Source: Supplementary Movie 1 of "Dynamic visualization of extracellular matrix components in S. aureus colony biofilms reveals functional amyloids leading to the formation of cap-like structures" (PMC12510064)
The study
The authors grow S. aureus colonies on agar containing the optotracer EbbaBiolight 680 (Ebba680), a small molecule whose fluorescence switches on when it binds a target, and film them to follow colony growth and extracellular matrix together.

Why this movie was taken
It is part of the basic description of the method in drop-inoculated macrocolonies. Strain SH1000 (wild type, methicillin-sensitive, no GFP): a 10 µl drop of exponential-phase culture was placed centrally on tryptic soy agar with 2 µg/mL Ebba680 in one well of a 6-well plate, at 37 °C. Single panel: whole well, overlay of brightfield (grey) and Ebba680 fluorescence (red). Automated microscope, 1.25X objective; each image is stitched from an 8x5 matrix of tiles, so tile edges show. Images every 30 min for 24 h; printed clock 0:00:00 to 24:00:00; frames may repeat in the file. Scale bar 10000 µm. A companion movie shows the strain without Ebba680.

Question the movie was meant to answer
How do the macrocolony in brightfield and any Ebba680 signal change over 24 h, and when and where is signal seen?

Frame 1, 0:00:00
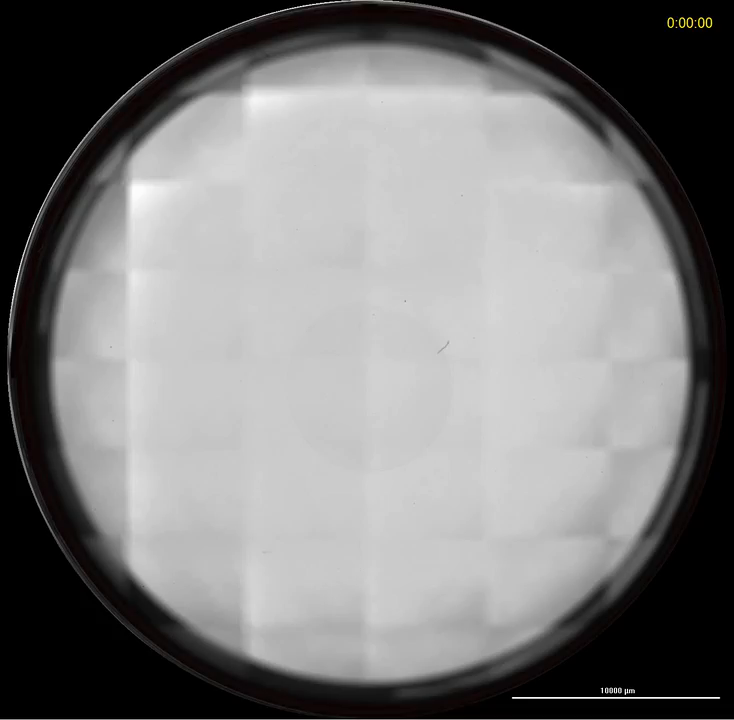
The system is a founding population of *S. aureus* SH1000, spread as a thin film on nutrient agar and about to build a macrocolony. These cocci lack flagella, so the population should thicken by division and widen mainly as growing cells push outward at the rim, fed from the agar below and by oxygen from above. As cells crowd, they are known to embed themselves in a matrix of proteins, extracellular DNA and polysaccharide, partly under density-dependent control such as the agr system, whose phenol-soluble modulins can act as surfactants or assemble into amyloid-like fibres (PMC3369951). Ebba680 in the agar fluoresces when it binds a target, so the experiment asks whether the growing colony supplies one, and when and where. The signal alone will not identify the molecule: in suspension and biofilm assays Ebba680 is reported to light up on the cell wall itself (PMC12494981), so cells and matrix are both candidates.

At 0 h the inoculum is a sparse layer of cells rather than a colony: it barely attenuates the brightfield light, leaving a faint, nearly circular disc about 8 mm across at the well's centre. That disc is the footprint of the drop, set by how the liquid wetted the agar, not by growth. No Ebba680 signal is visible in the disc or the surrounding agar. Both are bright in brightfield, however, and the overlay seems to show tracer only where it outshines the brightfield image, so a weak signal from founding cells or medium would be hidden.

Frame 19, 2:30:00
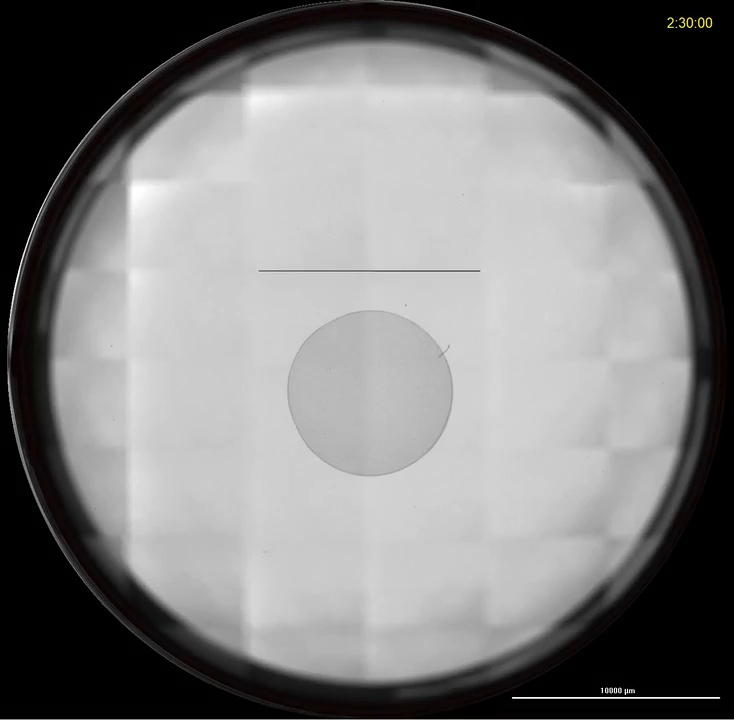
The founding cells are now dividing fast enough to fill in the drop's footprint. The film barely changes in the first half hour, then blocks more brightfield light from about 1 h, most steeply between 1:30 and 2:30. The light lost to the film roughly doubles every half hour from 1:00 to 2:30. That course fits a short adjustment to the agar surface followed by exponential division; *S. aureus* in rich medium at 37 °C typically doubles in about half an hour, although darkening is not a direct cell count.

The population is gaining density without spreading: the disc stays about 8 mm across, so daughter cells are probably still filling gaps and beginning to stack rather than pushing the rim outward. A thin, denser rim emerges as the lawn fills in. Probably the drying drop left extra cells at its edge, as evaporating drops of bacteria are known to do (PMC10444754), which growth then amplified, though better access to nutrients there could contribute.

No Ebba680 signal is visible. The lawn is still pale in brightfield, so only a strong signal would show through, and modest early binding cannot be excluded.

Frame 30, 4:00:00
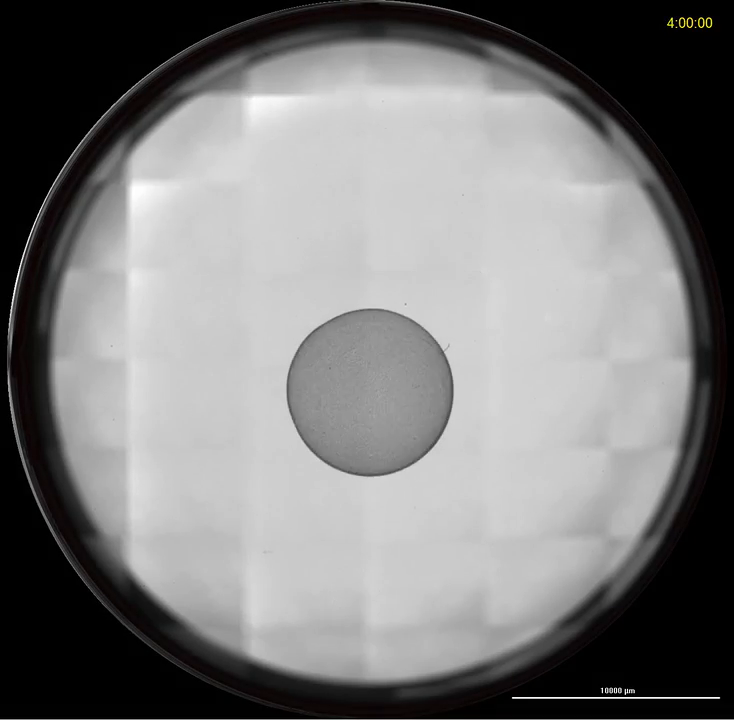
The population is now building upward into a multilayered colony: cells keep dividing within the drop's footprint, and the lawn blocks more brightfield light at every half-hour step. The absolute steps are largest between 3:00 and 4:00, but proportionally they shrink: light loss doubled each half hour up to 2:30 and now grows only about 1.4- to 1.6-fold per step. Division may therefore already be slowing as cells stack and share nutrients and oxygen, although light loss also rises less than cell number once layers overlap.

The rim thickens faster than the interior, becoming a distinct dark band that fades inward, while the centre stays the palest part. Rim cells may have started denser and can draw on unused agar outside, although a sloping colony edge also bends light and would exaggerate the band. The rim has advanced barely, if at all, leaving the colony about 8 mm wide. A fine grain appears in the interior by 3:30 and sharpens by 4:00, probably reflecting uneven local stacking.

Ebba680 signal remains invisible even though biomass has clearly increased, so any fluorescence present is still weaker than the brightfield image over it.

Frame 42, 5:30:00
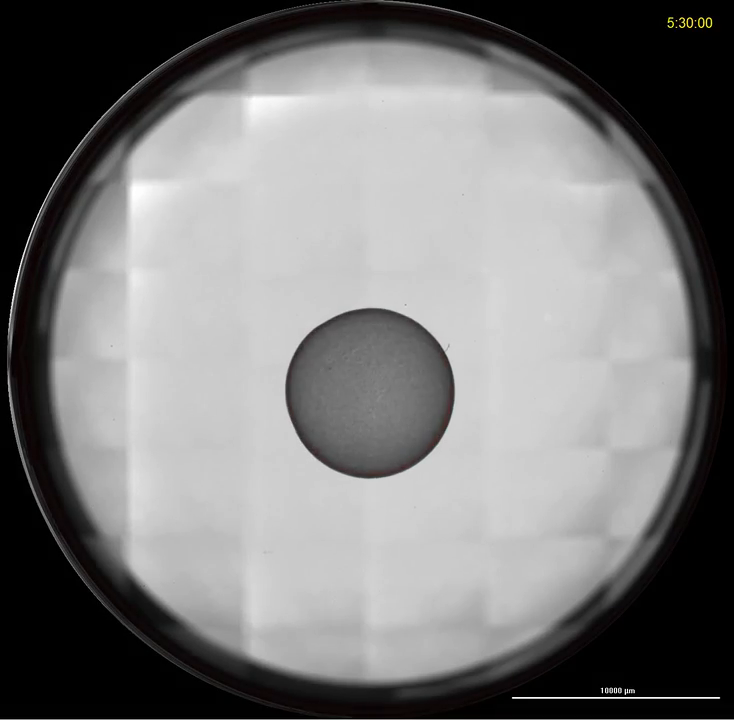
The colony has begun to show something Ebba680 lights up: signal first becomes visible at 5:30, as a thin, broken arc along part of the rim, after none at 5:00. It coincides with the densest band of the colony, while the interior, also much denser than before, stays without visible signal. Rim cells may have reached the crowding that promotes matrix release first, or simply packed more target, including cell wall, into the light path; tracer drawn from the unused agar outside could also favour the edge. The overlay adds its own bias: tracer seems to appear only where it outshines the brightfield image, which is darkest at the rim, so binding could have begun somewhat earlier and further in. The arc's one-sidedness may reflect uneven rim thickness or illumination near that limit. The tracer-free companion colony shows no such signal at this time.

Growth continues meanwhile. The lawn blocks more light at each step and the dark band broadens inward, so cells are still stacking. The rim has crept outward by only around 0.1 mm overall, suggesting that lateral pushing is just starting and that most new biomass still goes into thickness.

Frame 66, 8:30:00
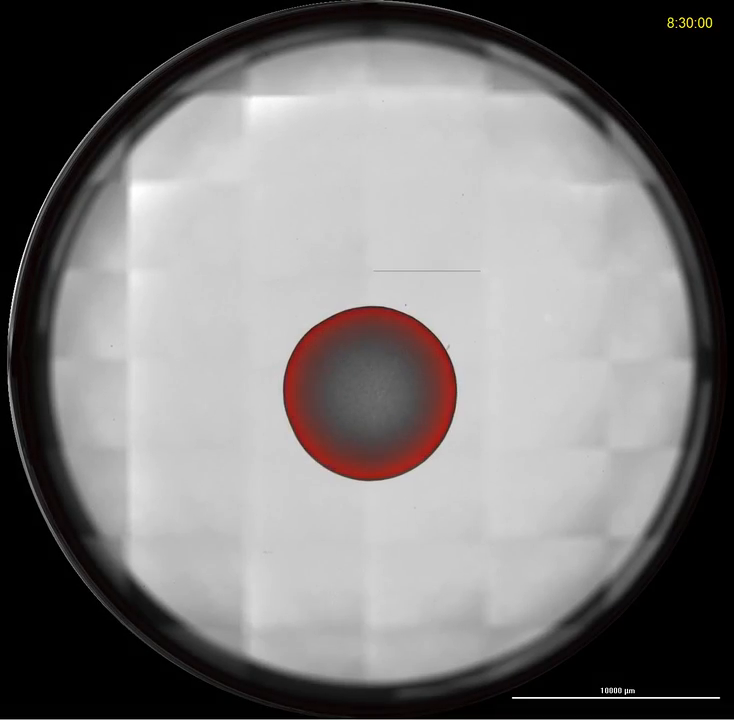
The colony is now lighting up with Ebba680 from its edge inward, with rim cells leading and those toward the centre following. The broken arc extends along the rim by 6:00 and closes into a complete ring by 6:30. From 7:00 it brightens and widens at each step, reaching nearly 2 mm inward by 8:30, an advance of roughly half a millimetre per hour, while the centre shows no visible signal. Closure of the ring suggests the earlier one-sidedness mainly reflected small differences near detection threshold.

Over the same interval the rim moves outward only about 0.1 mm, so signal is appearing within established biomass rather than only in newly added territory. The visible front falls throughout where the colony has darkened to a similar degree, about a third of the brightness of bare agar. That fits signal appearing wherever biomass passes a certain density, but an overlay that shows tracer only once it outshines the brightfield image would produce a similar match, so the front's speed is not purely a speed of matrix release. Lateral tracer supply from unused agar could also favour the edge. A very thin outermost margin, about 0.1 mm, stays dimmer, perhaps because its cells are youngest or the layer is thin. No signal is visible over the bright agar outside, where only a strong one could be seen.

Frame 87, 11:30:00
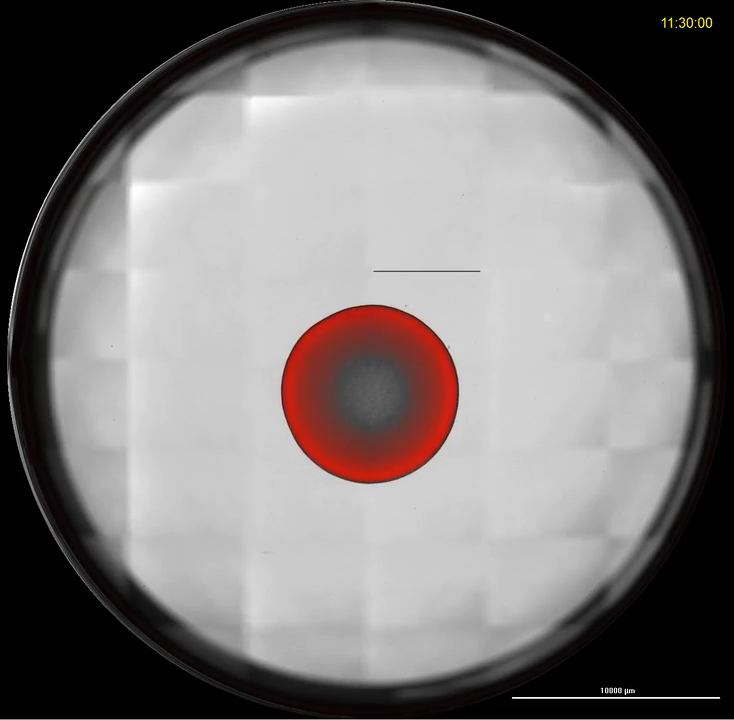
The colony is loading more Ebba680 target into biomass it has already built, while hardly widening. Fluorescence at the rim strengthens at every step, and the lit zone extends inward from just under 2 to about 2.6 mm, leaving a core roughly 3.4 mm across without visible signal. That inward spread is faster before 10:00 than after it, whereas the rim advances only about 0.1 mm over the three hours.

The core is also the optically thinnest part of the colony: it passes about twice as much brightfield light as the outer zone. The tracer-free companion colony has the same pale centre, so this reflects how the biomass is distributed and not the tracer. Central cells are present in numbers, but there are probably fewer of them in depth, perhaps because neighbours on all sides draw on the same agar. Less biomass means less target, and a paler background also hides weak fluorescence in this overlay, so the core may hold some bound tracer below what can be seen. Tracer depletion beneath the colony could contribute too. Brightfield darkening is now slight compared with the first hours, consistent with slowing growth while target, or tracer binding to it, keeps accumulating.

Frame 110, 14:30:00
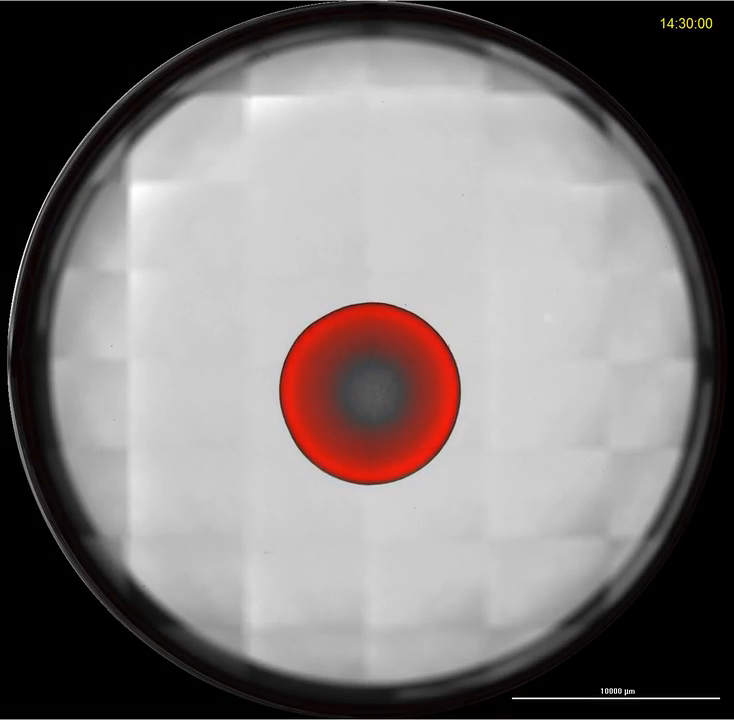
The colony is now mainly enriching Ebba680 binding in territory already lit, while the visible front still creeps inward. Rim and mid-zone fluorescence rises steadily from 11:30 to 14:30, and the core without visible signal shrinks from about 3.4 to 3.0 mm across, several times slower than the inward spread before 8:30. The boundary is slowing but not stopped, so a lagging centre is not excluded. The core also keeps darkening slightly in brightfield, and the front still sits where the colony has reached a similar optical density. Central cells may therefore gain target as they slowly thicken, held back perhaps by neighbours sharing the same agar; less available tracer there, or weak signal hidden under the paler brightfield image, could look the same.

Cells are still pushing outward, though only about 0.1 mm at the rim, leaving the colony about 8.7 mm wide. The strongest signal now forms a band just inside the edge, with a slightly dimmer margin outside it. That fits target building up in established, crowded biomass behind a younger, thinner growing edge, although the edge's slope alone would also reduce signal. No signal is visible over the surrounding bright agar.

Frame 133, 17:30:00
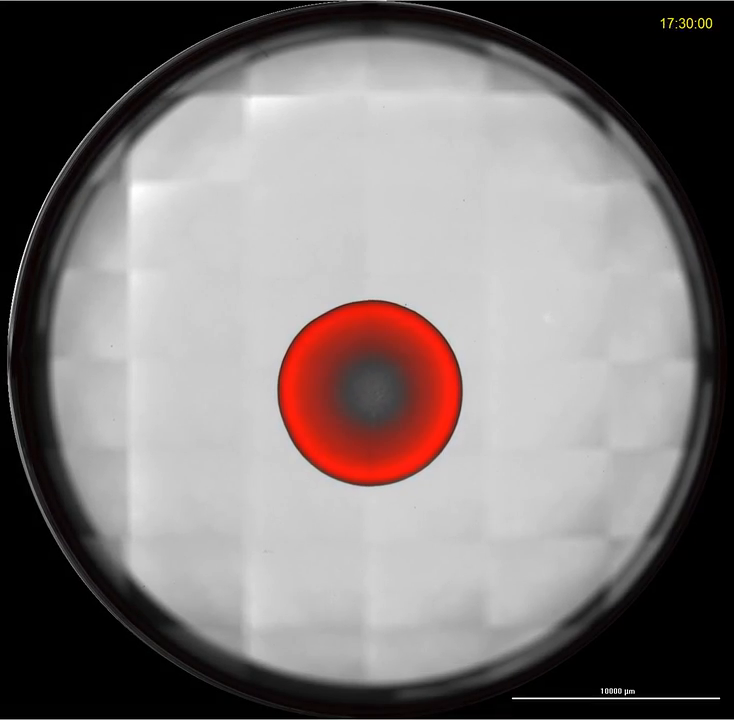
The colony keeps adding slowly to its edge and to its existing pattern of Ebba680 binding. The outer band brightens until its strongest part reaches the top of the display range, from about 15:30 to 16:00, so further binding there can no longer be read. The mid-zone, which is not at that ceiling, still gains clearly, and the core without visible signal shrinks from about 3.0 to 2.6 mm across while blocking slightly more brightfield light. The inward spread is thus slow but continuous over the last six hours, which suits central cells gradually accumulating biomass and target better than a fixed difference between two populations. Because the overlay hides tracer dimmer than the brightfield image, part of this advance may come from the core darkening.

Rim cells push outward by a further 0.1 mm or so, giving a colony about 8.9 mm wide. The dim outermost margin becomes slightly broader, as expected if new cells extend the edge faster than they build up detectable target. That fits Ebba680 binding as a property of crowded, older biomass, although a thin, sloping edge would also look dim.

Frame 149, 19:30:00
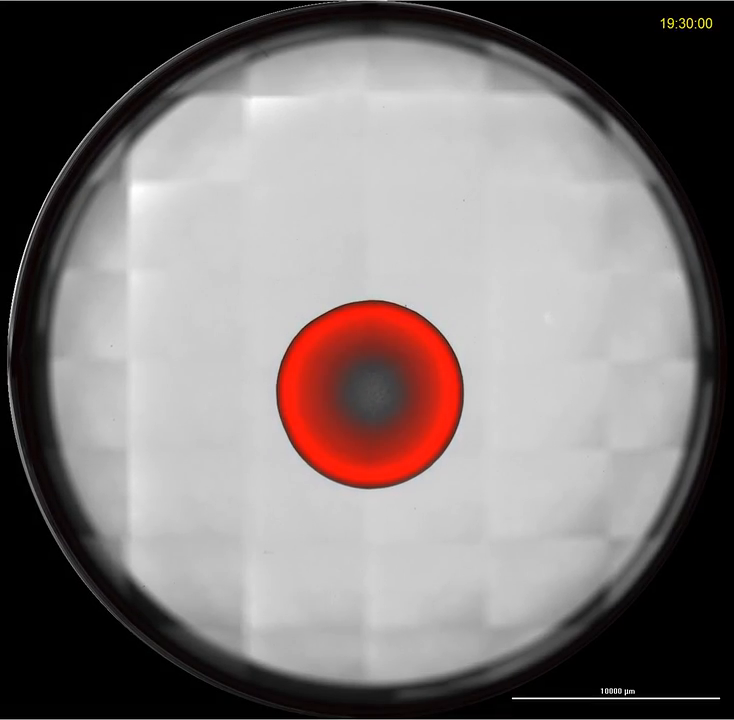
The colony remains in a slow growth phase, adding a little biomass at its edge while Ebba680 signal rises modestly in the zone already lit. Rim cells have pushed outward by less than 0.1 mm over these two hours, bringing the colony to about 9 mm wide. This is the same pace, about 0.03 mm per hour, that the rim has kept since it began to move. Such steady radial advance is also seen in *E. coli* colonies, where it is attributed to mechanical limits on spreading rather than to nutrients at the rim (PMC12106844); the same could apply to these cells.

The bright outer band broadens slightly inward, and the mid-zone gains some fluorescence. Either established cells are still releasing target or tracer is still diffusing to sites already present; much of the band is at the display ceiling, which hides further gain there. The central core without visible signal narrows slightly, to about 2.4 mm, its border a graded fade rather than a sharp front. That gradient suits a gradual radial change in nutrients, cell state, thickness or tracer supply better than a sharply separate central population, but does not distinguish among these causes.

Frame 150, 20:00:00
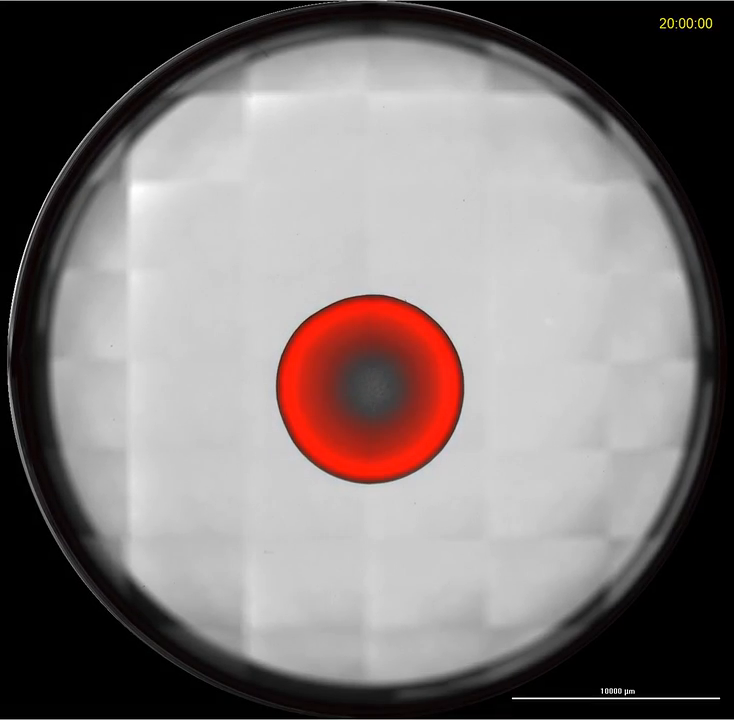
The colony barely changed in this half hour. It remains about 9 mm wide, the outer band stays strongly lit by Ebba680, and the graded fade into a central core of roughly 2.4 mm without visible signal looks the same. At its recent pace the rim would advance only about 0.01 to 0.02 mm in 30 minutes, too little to resolve with confidence here, so slow marginal division may well be continuing.

The colony as a whole appears about 0.25 mm displaced within the well. A speck close beside it moves with it, while more distant specks and the well wall do not, so this is most likely a local image-alignment step, not migration or one-sided growth, as expected for cocci without flagella.

The stable radial pattern suggests that target supply and tracer binding now change over hours. It cannot separate a halt in matrix release from continued binding hidden at the display ceiling.

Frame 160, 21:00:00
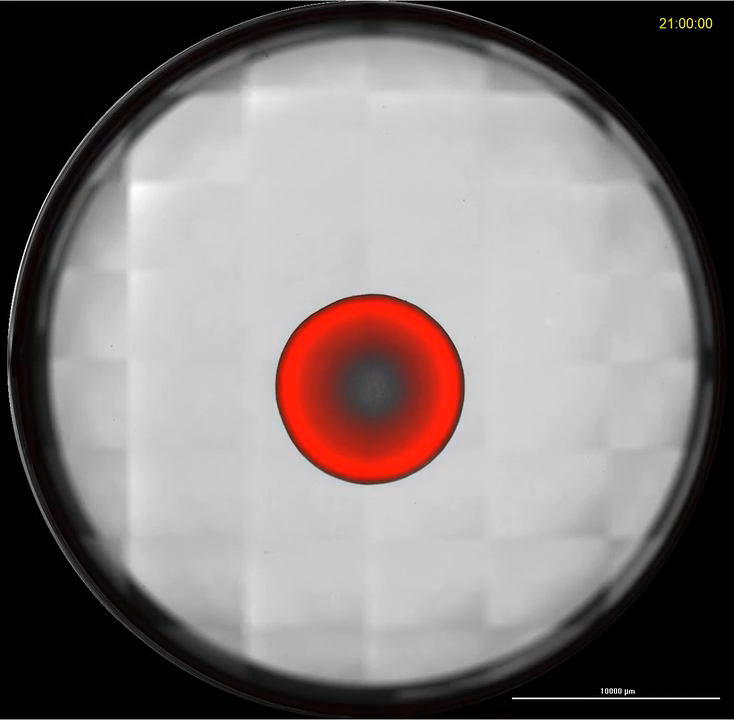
The colony is still growing slowly, with cells at the margin adding little new territory. The rim advances by at most a few hundredths of a millimetre in this hour, close to the resolution limit, leaving the colony about 9.1 mm wide. The slight widening appears all around, which suits continued division and passive pushing at an edge that still reaches unused agar.

Ebba680 binding keeps its established pattern: the outer band stays strong and perhaps broadens very slightly, a thin dim margin remains outside it, and the signal still fades gradually into a core now about 2.3 mm across. Central cells have sat for many hours without visible signal, yet the lit zone keeps edging toward them, so a very slow delay remains possible. The movie cannot tell whether they make little target, hold it in a form the tracer cannot bind, receive too little tracer, or carry a weak signal masked by the paler brightfield image there. No signal is visible over the agar outside, which is too bright for weak binding to show.

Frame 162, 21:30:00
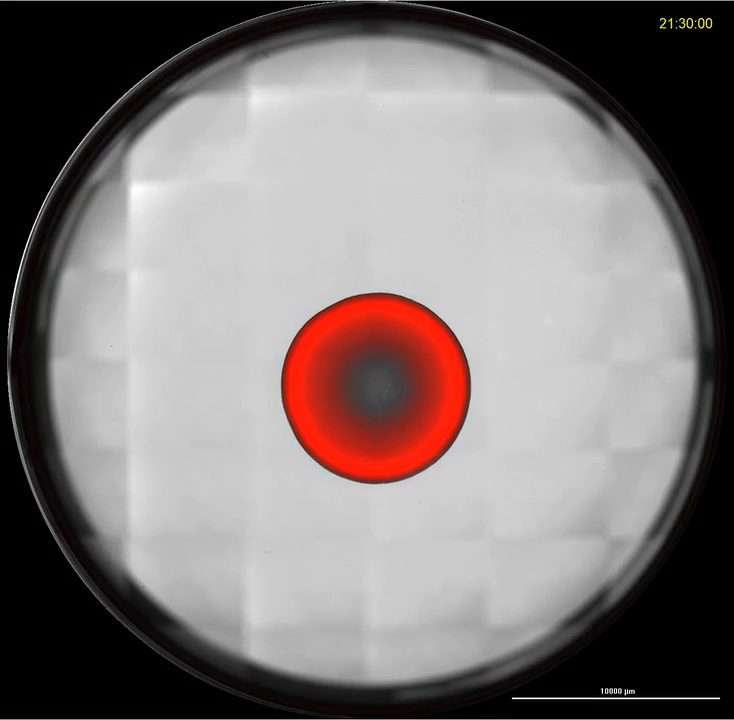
The colony did not measurably grow or reorganise in this half hour. It stays about 9.1 mm wide, as expected if its margin cells are still dividing at the recent slow pace, which would add less than the movie can resolve.

The whole colony again sits about 0.3 mm to one side within the well, but an agar speck beside it shifts by the same amount while the well wall stays put. This is most likely an image-alignment step rather than migration, and the colony's unchanged outline also argues against one-sided growth.

The radial Ebba680 pattern is retained: a strong outer band, then a graded fade into the core without visible signal. The dim margin keeps its width within what image registration allows. This persistence suggests that bound target is held stably in the established biomass, in matrix or on cell walls, though it cannot distinguish stable binding from balanced gain and loss.

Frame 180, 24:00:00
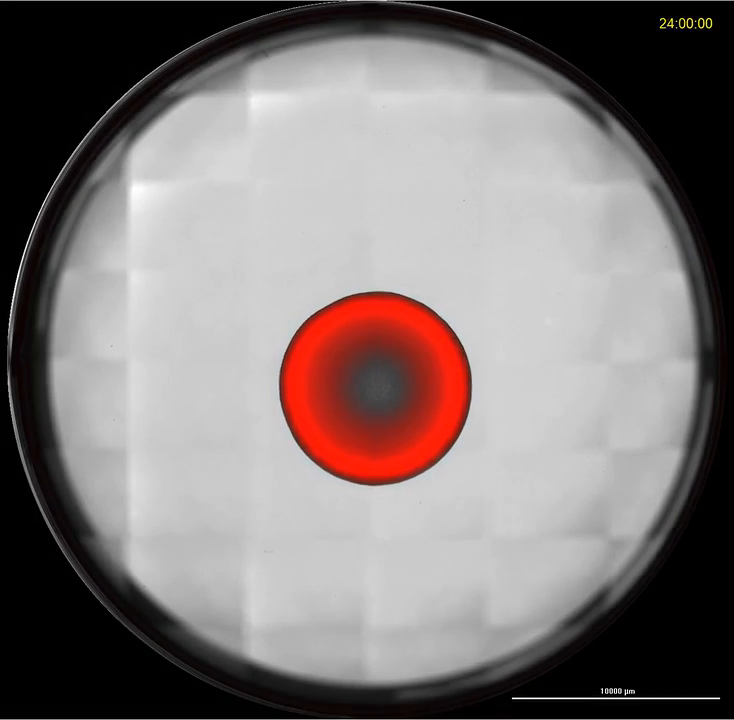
The colony ends the day still expanding slowly at its margin, with Ebba680 signal edging only slightly further inward. Rim cells push outward by a little under 0.1 mm all around in these 2.5 hours, reaching about 9.3 mm across, so marginal growth continues at its earlier pace of about 0.03 mm per hour.

The rim now lies about 0.6 mm beyond the drop's footprint, but the dim margin is only about 0.2 mm wide. Strong signal therefore extends into territory gained since inoculation. Probably the expanding edge gains detectable target as it thickens and ages, although older, already labelled biomass may also have been pushed outward.

The mid-zone gains a little until about 23:00 and then levels off, and the core without visible signal narrows to about 2 mm after 24 h. Visible binding thus began at the rim at 5:30, spread inward quickly until about 8:30 and ever more slowly afterwards, without reaching the centre. The core also remains the optically thinnest part of the colony, so less biomass, cell state, tracer supply and masking by the brightfield image all remain possible causes; the movie does not identify the target.

